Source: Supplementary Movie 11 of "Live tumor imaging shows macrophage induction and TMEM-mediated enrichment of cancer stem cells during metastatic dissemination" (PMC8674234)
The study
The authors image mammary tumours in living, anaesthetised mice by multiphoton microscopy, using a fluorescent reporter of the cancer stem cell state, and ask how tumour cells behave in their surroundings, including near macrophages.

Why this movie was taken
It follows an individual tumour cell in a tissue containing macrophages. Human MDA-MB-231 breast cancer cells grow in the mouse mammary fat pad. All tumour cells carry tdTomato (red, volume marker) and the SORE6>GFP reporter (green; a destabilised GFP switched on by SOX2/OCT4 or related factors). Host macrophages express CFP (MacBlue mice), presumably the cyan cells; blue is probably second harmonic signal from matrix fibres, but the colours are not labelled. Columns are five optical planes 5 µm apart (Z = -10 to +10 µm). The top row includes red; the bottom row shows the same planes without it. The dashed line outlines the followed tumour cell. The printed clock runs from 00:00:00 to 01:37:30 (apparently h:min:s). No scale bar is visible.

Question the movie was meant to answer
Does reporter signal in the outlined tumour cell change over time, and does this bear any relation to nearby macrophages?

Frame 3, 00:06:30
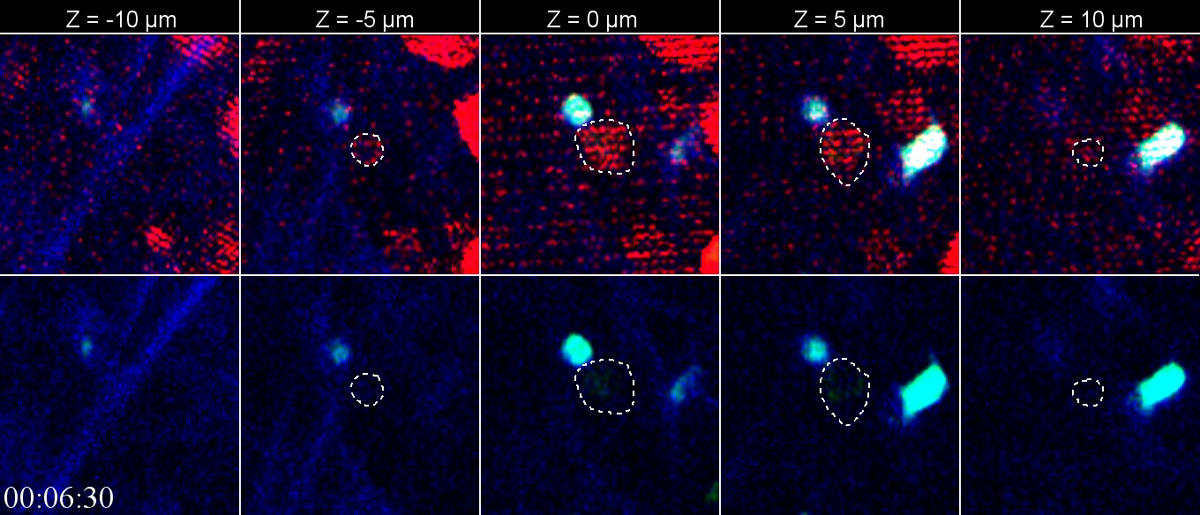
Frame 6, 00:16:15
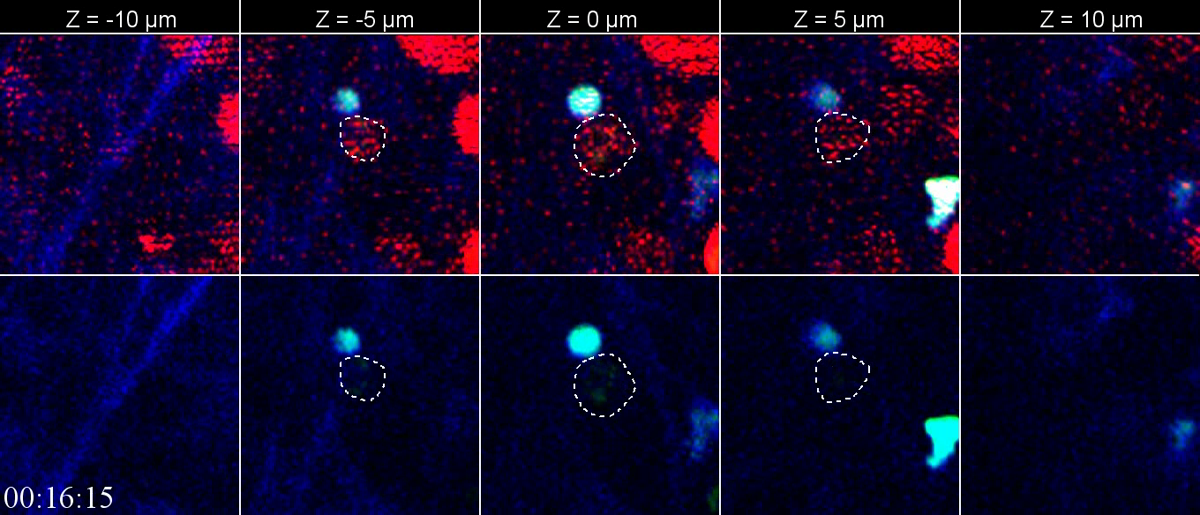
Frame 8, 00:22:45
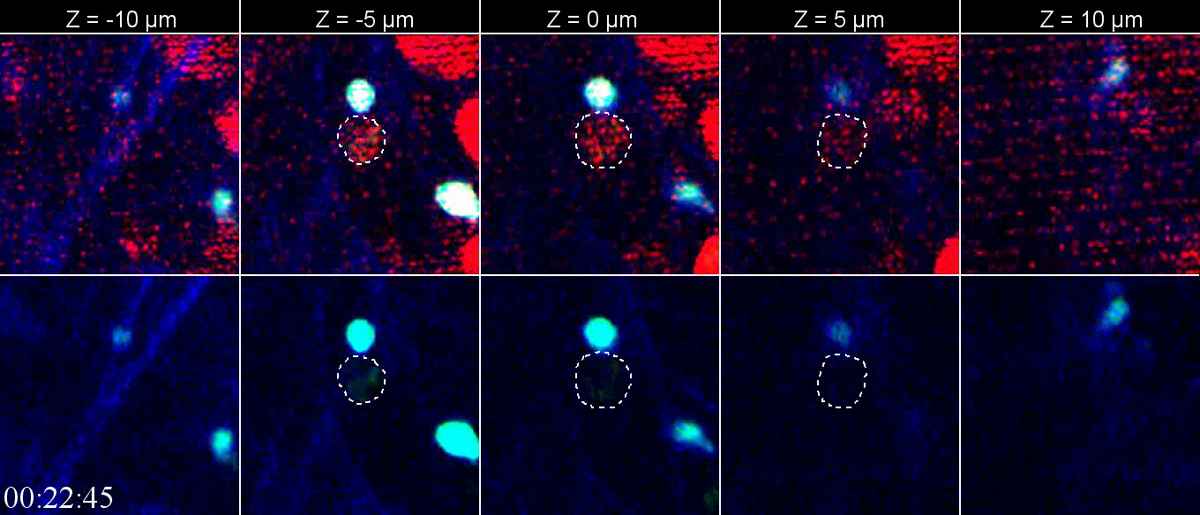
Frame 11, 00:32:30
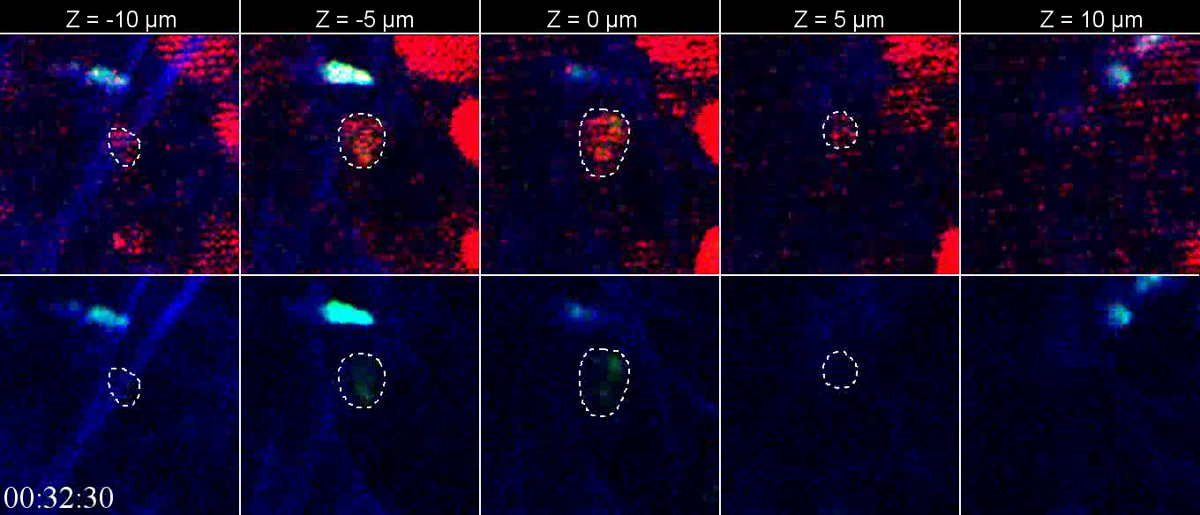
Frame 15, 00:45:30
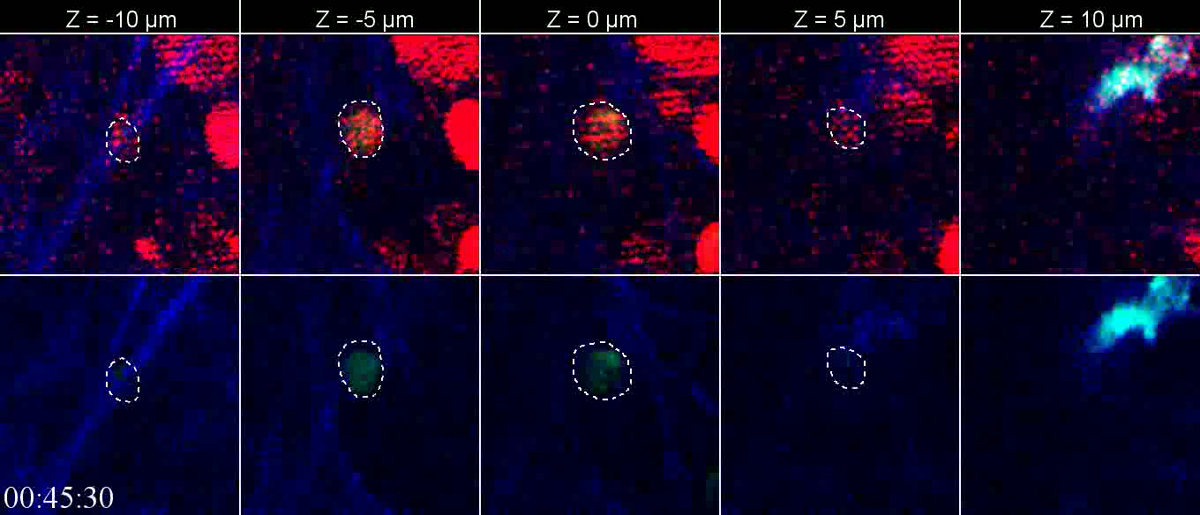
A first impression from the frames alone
Reporter GFP emerges late in a prolonged macrophage pairing and keeps rising after the macrophage leaves, on a timetable tight for induction by the visible contact. The frames show apparent abutment from about 6:30, a faint GFP patch at 22:45, clearer GFP at 29:15, companion gone by 32:30, and a continued rise to about 01:18. From established knowledge, promoter activation, transcription, translation and GFP maturation together usually take tens of minutes. GFP visible about 16 min after first apparent contact therefore suggests (inference) that the trigger came before the visible contact, perhaps because the two were already close at 00:00, or that messenger or immature GFP was already present. Output outlasting the partner would be a 'touch and go' switch with memory, not a signal needing continued contact.

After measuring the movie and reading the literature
Stem-cell reporter keeps brightening after macrophage leaves
In one filmed tumour cell the green stem-cell reporter starts climbing about a quarter of an hour after a macrophage settles against it and keeps climbing after the macrophage leaves; the paper already shows this event, and ordinary reporter lag could explain the timing without a memory switch.

The claims that matter most, causation by contact and memory after it, could not be tested: there is one cell, no RNA readout, no known maturation rate for this reporter here, and no second separation event. What follows rests on 1 of 1 cell.

The events are largely as described. A round CFP cell sits 7-12 px from the drawn outline at the start, abuts it in all eight frames from 6.5 to 29.25 min, and is away by 32.5 min (the same event in Movie 10). Green summed over the planes leaves its early baseline at 22.75 min and stays above it. It rises about four times faster after the companion leaves than during pairing, nearly levelling from about 78 min.

Several things were missed. The cell is faintly green from the first frame, while strongly red neighbours are not; the paper's minimal-promoter control shows a similar faint signal. Green background is clipped to zero, so apparent onset is partly a display threshold. The red volume marker rises threefold while the cell moves to shallower planes; the green-to-red ratio still rises about tenfold, but optics or shape may contribute. Two more macrophages come close, at 26 and at 74.75-78 min, the latter alongside an abrupt jump in both colours.

The proposed interpretation does not follow. In a simple expression model, transcription that stops at departure still gives rising fluorescence until 90-237 min in all eight parameter sets, so memory is unnecessary. Early timing is less settled. The measured early fraction, 0.081, lies above every contact-start set (at most 0.055) and below every set starting 30 min before the recording (at least 0.207). A start slightly before visible contact is allowed; a much earlier one fits poorly. The constants are generic, though fluorescent proteins can mature in minutes.

In the one independent induction movie, in culture, green doubles in the first frame after the stated contact, but the cell compacts and reddens in that frame. This does not test departure.

The source paper reports onset at about 0.5 h for this cell and 1.5 h on average, and Fig. 4a shows GFP rising with the companion gone. The authors told reviewers that contact lasts 0.5-1.5 h before activation. Prolonged output after transient Notch signalling is established elsewhere. What remains is an unremarked detail of one published example with an ordinary candidate explanation. Timed separation with transcription block would decide it.

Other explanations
1. Trigger well before the visible contact (about 15%). For: companion already near at 0 min and faint GFP present; early fraction exceeds every contact-start set. Against: a start 30 min before the recording predicts 2.5-5.6 times too much early signal. A start only minutes early cannot be separated.

2. Spontaneous rise unrelated to contact (about 10%). For: one cell; about 7% of non-contacted cells convert in culture over 30 h, read by eye from Fig. 4f. Against: timing in this cell and the paper's more than fourfold enrichment with contact.

3. Optical or shape effect as the whole cause (about 5%; as a contributor about 50%). For: red rises threefold, the outline moves 8 µm shallower, large neighbours brighten; in Movie 12 green doubles (27.9k to 59.9k) in the one frame in which the outline shrinks from 5530 to 3917 px and red rises. Against: G/R rises more than tenfold, though clipping of low green and high red distorts that ratio.

4. True memory switch (about 5%, not excluded). For: rise outlasts the companion. Against: not needed, and other macrophages come close at 26 and 74.75-78 min.

5. CFP spill into green. Possible for part of the 74.75-78 min jump: green at Z=+5 rises to 18-34 levels beside the third macrophage. Against for the main rise: from 35.75 to 71.5 min no CFP object was measured within 38 px.

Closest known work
Nearest: PMC8674234 (opened, the source). Same cell, same induction, about 0.5 h onset and continued rise pictured. Left as new: only the explicit note that the rise outlasts the companion in 1 of 1 cell.
PMC10080980 (opened): in MDA-MB-231, TNFα plus Jagged1 gives p65 nuclear entry at 17 min and retention over 4 h. Same idea of a fast and sustained response; differs in using soluble ligands and another readout.
PMC2680760 (opened): models, and cites cases of, transient Notch signals giving prolonged output; no macrophages or SORE6.
PMC8938947 (opened): fluorescent protein maturation takes minutes to hours in yeast; dsCopGFP not in the passages read.
PMC5129016 (search listing only): macrophage contact, Notch1 and MenaINV.

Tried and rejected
Red bleed-through into green: rejected. 
Background change making the early faint GFP: rejected by displaced masks. 
Global brightening as sole cause: rejected by G/R, but the red co-rise stays unexplained. 
Exponential rise with no break: fits worse than hinges (AICc 110 against 104 and 101), weak evidence given clipping. 
Movie 12 as a departure test: dropped; outline segmentation failed in many frames, the macrophage stays near, and its green is not monotonic (89k at 90 min, 63k at 110 min). 
Movies 1, 9 and 13 as controls: only a crude field-wide green sum, which fell in Movies 1 and 13 and ended about 18% higher in Movie 9 (250 to 295, with dips), so it is neither clean evidence of absence nor a repeat.

